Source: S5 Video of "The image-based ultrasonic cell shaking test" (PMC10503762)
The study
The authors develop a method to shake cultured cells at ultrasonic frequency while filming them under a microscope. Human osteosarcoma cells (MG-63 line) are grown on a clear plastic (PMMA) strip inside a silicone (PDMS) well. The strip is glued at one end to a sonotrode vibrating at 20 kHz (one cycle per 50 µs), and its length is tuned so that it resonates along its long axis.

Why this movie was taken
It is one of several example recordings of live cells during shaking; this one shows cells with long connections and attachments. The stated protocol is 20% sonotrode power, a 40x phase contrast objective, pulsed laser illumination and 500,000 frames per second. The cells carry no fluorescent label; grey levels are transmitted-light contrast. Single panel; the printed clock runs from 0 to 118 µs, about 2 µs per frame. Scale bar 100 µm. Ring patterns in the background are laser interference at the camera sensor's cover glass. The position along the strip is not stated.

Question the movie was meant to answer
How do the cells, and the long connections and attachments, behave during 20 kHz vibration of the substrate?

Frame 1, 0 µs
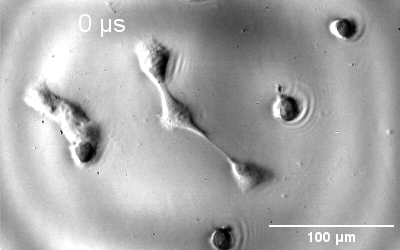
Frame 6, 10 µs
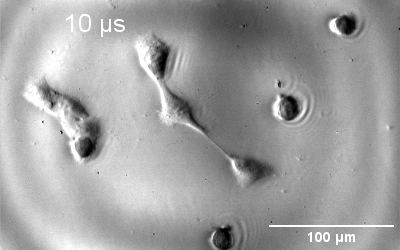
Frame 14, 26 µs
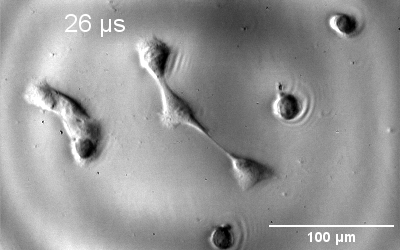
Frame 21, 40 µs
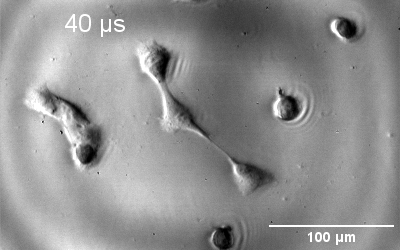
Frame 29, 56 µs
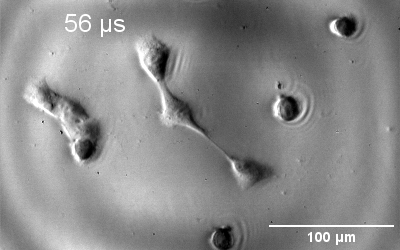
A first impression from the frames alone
Loose and attached structures may follow two different amplitude-lag rules. The notes' measurements put the two weak followers at about 0.2 of the plastic's stroke with a 10-12 µs lag, and the strand midspan at about a third with a 7 µs lag. Fluid above an oscillating wall loses amplitude by the same exponent as its phase lag. On that rule, 0.2 predicts about 13 µs and a third about 9 µs, both close to the measurements. The neck-joined body instead covers about 0.77 of the stroke with up to 6 µs of lag, where the fluid rule would allow only about 0.47. An anchored spring slowed by drag (amplitude = cosine of the lag) predicts about 0.73. One clip may therefore separate structures carried by entrained fluid from structures held by an elastic base. The agreement rests on few objects and coarse values, and a cell wider than the viscous layer should not strictly follow point fluid motion.

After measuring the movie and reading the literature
Loose cells do not follow separate lag rule
When cells on a plastic strip are shaken 20,000 times a second, loosely held cells move less and later than the plastic, but in this small set of movies the motion of whole cells does not split into one group carried by fluid and another held by an elastic base.

What decides the cause cannot be run here: there are no free beads, no second frequency and no second viscosity. What can be tested is whether amplitude and delay fall into two families.

The measured motions are mostly as the reader said. Specks on the plastic agree to 0.2°, static dust stays still, and synthetic moving cells are recovered. Two loose round cells move at 0.22 and 0.17 of the plastic's stroke, 11-12 µs late. Chain bodies move at 0.80-0.93, 3-5 µs late. The strand midspan, measured across its axis, moves at 0.38, 7 µs late.

The two families are not supported. Across this movie and S1, S4 and S7, 25 of 26 lagging cell patches lie nearer the cosine rule than the fluid rule, and only one is within two window-placement SDs of the fluid rule. A third isolated round cell, R3, moves at 0.67 with 42° lag, with the attached bodies. The two rules cross at amplitude 0.27 and lag 74°, so loose cells near that point fit both: R1 is almost tied, an edge-cut S7 cell is tied, and R2 prefers cosine (0.011 against 0.039).

Several measurements go against a tidy alternative. Only 13 of 26 patches sit on the cosine curve within two SDs; 11 miss by more than 0.05 and 17 lie outside it. Four exceed the plastic's own amplitude. Within this movie alone there is a wide amplitude gap, 0.22 to 0.67, filled only by cells from other movies. The strand midspan is closer to the fluid rule, though its lag runs from about 33° to 68° along the strand, so one point cannot establish a rule, and there is one strand.

Seen: one broad spread of coupling, on the cosine side of the fluid rule. Untested: why. The cosine formula follows from a spring slowed by drag and equally from a mass pulled through a viscous link. A simple average over the 3.5-4.0 µm viscous layer predicts for a 16 µm sphere touching the wall 0.13-0.17 at 46-71°, less lag than the loose cells show, but it ignores the wall and is not excluded. Inertia plus lossy attachment, varying between cells, is my inference.

The source paper plots a reduced, delayed cell body in S1 and attributes it to mass and missing neighbours (Fig 18); it does not plot amplitude against phase or analyse S5. Similar mechanics, for particles on oscillating crystals, is established. What remains is mainly a negative result.

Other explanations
1. Two families, fluid-carried and elastically held (about 10%). For: amplitude gap in this movie; R1 7° and midspan 5-6° from Stokes. Against: R2 is 17° from Stokes, isolated R3 20°, other strand points are off Stokes, and R1 and R2 also fit cosine within 3-4°.
2. Finite cell passively averaged over the viscous layer, R1 and R2 only (about 15%). Layer 3.5-4.0 µm; a 16 µm sphere touching the wall gives 0.13-0.17 at 46-71°. R2's amplitude fits, its lag (84°) is larger; a 1 µm gap gives lags up to 87° but amplitude 0.10-0.13. R1 moves more than either. Smaller spheres with a gap come closer in amplitude. Wall lubrication, cell height and shape are omitted, so not excluded.
3. Mass on a viscoelastic link versus spring plus external drag: inseparable at one frequency. Inertia alone gives link loss angles 86-87° (R1, R2) and 91-96° (R3, chain); above 90° needs external drag or non-rigid motion.
4. Tracking artefact under 5%; but rotation, non-rigid cells, height-dependent optics and bending of the strip (admitted in the paper) limit accuracy to several degrees.

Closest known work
Nearest opened: PMC10503762 (source). Same: a delayed, reduced cell body beside attached regions at 20 kHz, put down to inertia. Left over: amplitude and phase of 26 lagging cell patches against two rules, with a negative result for the two families.
PMC8157064 (opened, passages): quartz crystal microbalance review; objects on a sideways-oscillating plate joined by a complex contact spring, coupled resonances seen as circles in shift-bandwidth plots. Same mechanics; differs in MHz, no imaging of each particle.
PMC4419684 (opened, passages): spheres on a plate, including PMMA-coated and in water; spring-plus-dashpot contact, large spheres held still by inertia. Same idea for a nearly still object; differs in glass spheres, MHz, nanometre strokes.
PMC11223097 (not opened, search result only): hydrodynamics of stiffly bound particles.
Seven searches found no amplitude-phase plot of imaged cells.

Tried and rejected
Plain 2D tracking of the strand (0.77 at 38°) rejected for the aperture problem; replaced by normal motion. First S7 results included static features in the substrate reference and were discarded; checks use moving scratch features only. The earlier '26 of 27 patches' is replaced by the a check count (25 of 26), which drops some patches on shared cells; cell boundaries in clusters are still judged by eye and the patches may not be fully independent. S3 reference was a static speck, so S3 is unused. S1 'bead' and 'bottom blob' do not move and may be dirt, so are not fluid markers. A check returned nothing and was rerun. S8 'low' leads the substrate by 8°, unexplained; its two references differ by 3.6°.

